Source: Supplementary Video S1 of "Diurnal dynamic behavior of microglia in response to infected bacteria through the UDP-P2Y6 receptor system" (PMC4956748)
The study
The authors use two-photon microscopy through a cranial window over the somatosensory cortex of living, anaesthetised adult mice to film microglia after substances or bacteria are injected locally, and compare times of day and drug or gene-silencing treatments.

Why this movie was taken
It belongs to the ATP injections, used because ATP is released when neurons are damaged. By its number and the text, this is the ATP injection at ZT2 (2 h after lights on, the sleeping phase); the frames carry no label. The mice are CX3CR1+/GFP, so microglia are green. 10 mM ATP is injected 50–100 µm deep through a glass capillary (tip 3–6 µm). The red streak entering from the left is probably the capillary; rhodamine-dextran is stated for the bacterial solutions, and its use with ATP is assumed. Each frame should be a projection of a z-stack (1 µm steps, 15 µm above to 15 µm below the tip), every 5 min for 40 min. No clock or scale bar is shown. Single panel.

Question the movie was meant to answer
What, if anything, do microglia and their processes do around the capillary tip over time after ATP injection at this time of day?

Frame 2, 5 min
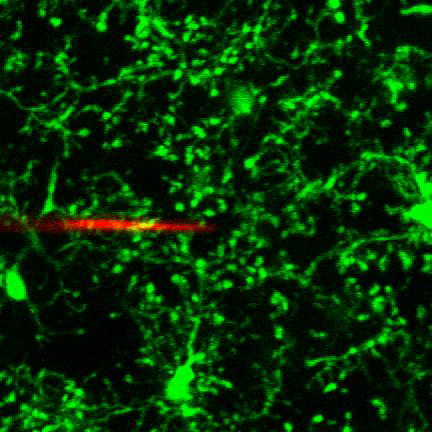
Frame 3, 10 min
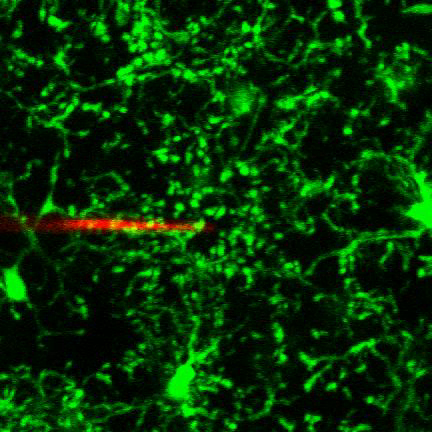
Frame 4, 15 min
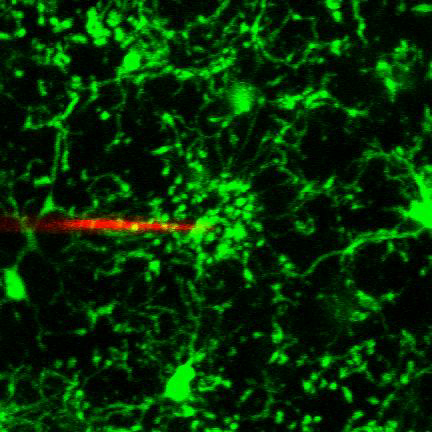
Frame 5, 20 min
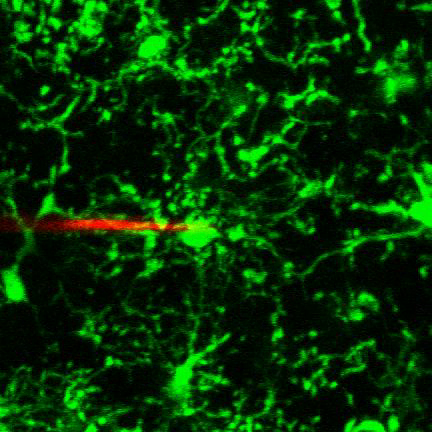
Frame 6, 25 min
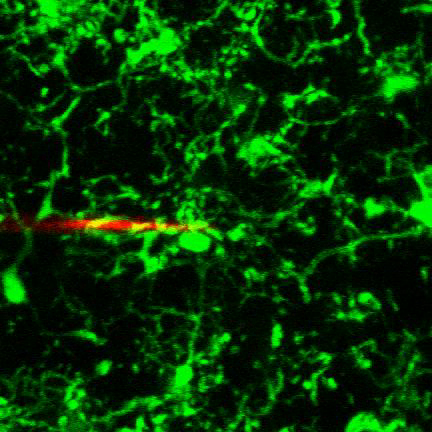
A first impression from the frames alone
Process endings gather ahead of the opening, then are replaced within one interval by a compact mass further back on the tip. Seen: at 10 min the endings are loose. At 15 min many separate endings form a cluster lying mostly ahead of and around the tip. At 20 min that cluster is gone and one smooth mass sits on and beside the end of the capillary, with thin strands trailing from the far side. The centre of the signal moved back by roughly one soma width. Inference: P2Y12-guided endings may first meet in the ejected ATP plume, then slide or fuse onto the glass or the insertion wound as the plume clears. That would make two steps, chemotactic gathering and then adhesion-dependent packing. Rival: the endings left the imaged slab while a soma or thick process entered it.

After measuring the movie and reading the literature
Microglial tips gather, then a lump dominates
In one mouse-brain movie, microglial process tips gather around an ATP-filled capillary and most of those ahead of it are gone five minutes later while a lump already forming on the glass fills out; gathering is well known, and flattened depth images cannot say whether the lump is packed endings, a cell body entering view, or both.

ATP signals damage, and microglia send processes towards it. In this one movie, green signal within 13 µm of the capillary tip more than doubles from 5 to 15 min, as bulb-like endings collect around and ahead of the opening. Five minutes later most endings ahead are gone: 21% of the pixels bright there at 15 min are still bright, against 51% and 36% over the two earlier intervals. A smooth body now sits on and beside the glass.

The word "replaced" is too strong. A body of 21 µm2 was already on the tip at 15 min and grows to 66 µm2; 60% of the 20 min lump footprint was already bright at 15 min. The centre of signal moves 2.4 µm, a third of a soma width, a step within ordinary variation for this movie.

The decisive test, an unprojected stack, does not exist, and the indirect test for a depth jump came out against one: at 15-20 min only 1 of 4 distant bodies is lost, 0 of 5 gained, and tissue near the tip changes more (0.42) than distant tissue (0.72). Over the whole movie, however, the tissue in view does change. Of 9 distant bodies at 40 min, 6 were absent at the start, against 0 of 2, 1 of 5 and 0 of 3 in the other movies, and distant tissue correlates only 0.27 from first to last frame. The lump is soma-sized. I infer a mixture of local convergence onto the glass and slow entry of a soma or thick process, at about 55%. What the lump is remains unknown.

S2, the other ATP movie, also shrinks from a 255 µm2 dome to an 89 µm2 mass at the tip, while its distant tissue changes too (0.60), although 0 of 2 distant bodies are lost. S3 packs without retreat and S4 accumulates little. That is 1 loose repeat in 3.

Convergence is established: processes converge on ATP pipettes, then enter and clog them, lowering the measured convergence (PMC7769883), and in vivo they form a containment that shrinks on the tip (PMC6386999). The source prints both states (Fig. 2b, c) and plots a mean peak near 15 min with a fall by 20 min, without describing the switch. UDP also ends in a lump at the tip. Nothing tests adhesion or the plume for ATP, so the two-step mechanism cannot be judged. What remains new is small: an unidentified lump in one movie.

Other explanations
1. Depth change alone explains the swap (20%). For: whole-movie turnover of bodies (6 of 9). Against: no jump in far tissue at 15->20 min, and local change exceeds far change.
2. Endings alone converge, fuse on or enter the glass (15%). For: local change; yellow overlap at the end of the glass; clogging of the pipette in PMC7769883. Against: the smooth soma-sized oval, and the turnover of bodies elsewhere.
3. Two steps as inferred, plume chemotaxis then adhesion-dependent packing (6%). For: order of events. Against: plume, adhesion and receptor blocking were not tested for ATP in this paper's text or figures that I read; the body began by 15 min.
4. A soma migrating to the tip (3%). Against: somata did not move for up to 1 h in slices given a P2Y12 agonist; no moving soma can be followed here.
5. Lateral drift or display change (1%). Against: whole-frame shifts 0.5 px or less and steady mean green.

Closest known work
Nearest: PMC7769883 (opened at passages). Same: processes converge on an ATP pipette, then enter and clog it, so measured convergence falls. Differs: brain slice; no soma-sized lump beside the glass.
PMC6386999 (opened at passages). Same: in vivo ATP pipette, a process containment shrinks to a constant final diameter. Differs: no later lump.
PMC4634193 (opened at passages). Same: synchronous circle of processes reaching a P2Y12 agonist pipette, somata still. Differs: slice, no lump.
PMC4956748 (source, opened): Fig. 2b, c, m.
Left as new: only the undescribed form and timing of the lump in this one movie, whose identity is unknown.

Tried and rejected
Calling the swap a depth artefact: withdrawn, because the interval-specific tests did not support it. Red streak as a depth gauge: uninformative, constant within 0.4 px with texture correlation that does not fall with lag in S1 and S2; a pasted overlay and a truly fixed capillary cannot be told apart. Centroid jump as proof: rejected by the random-region control. Lateral drift: rejected, though local vertical shifts of up to 6 px at left and 2 px the other way at right occur. Body counting is coarse: it registers only bodies of 18 µm2 or more and tolerates 8 px of movement, so gradual fading is spread over several intervals.

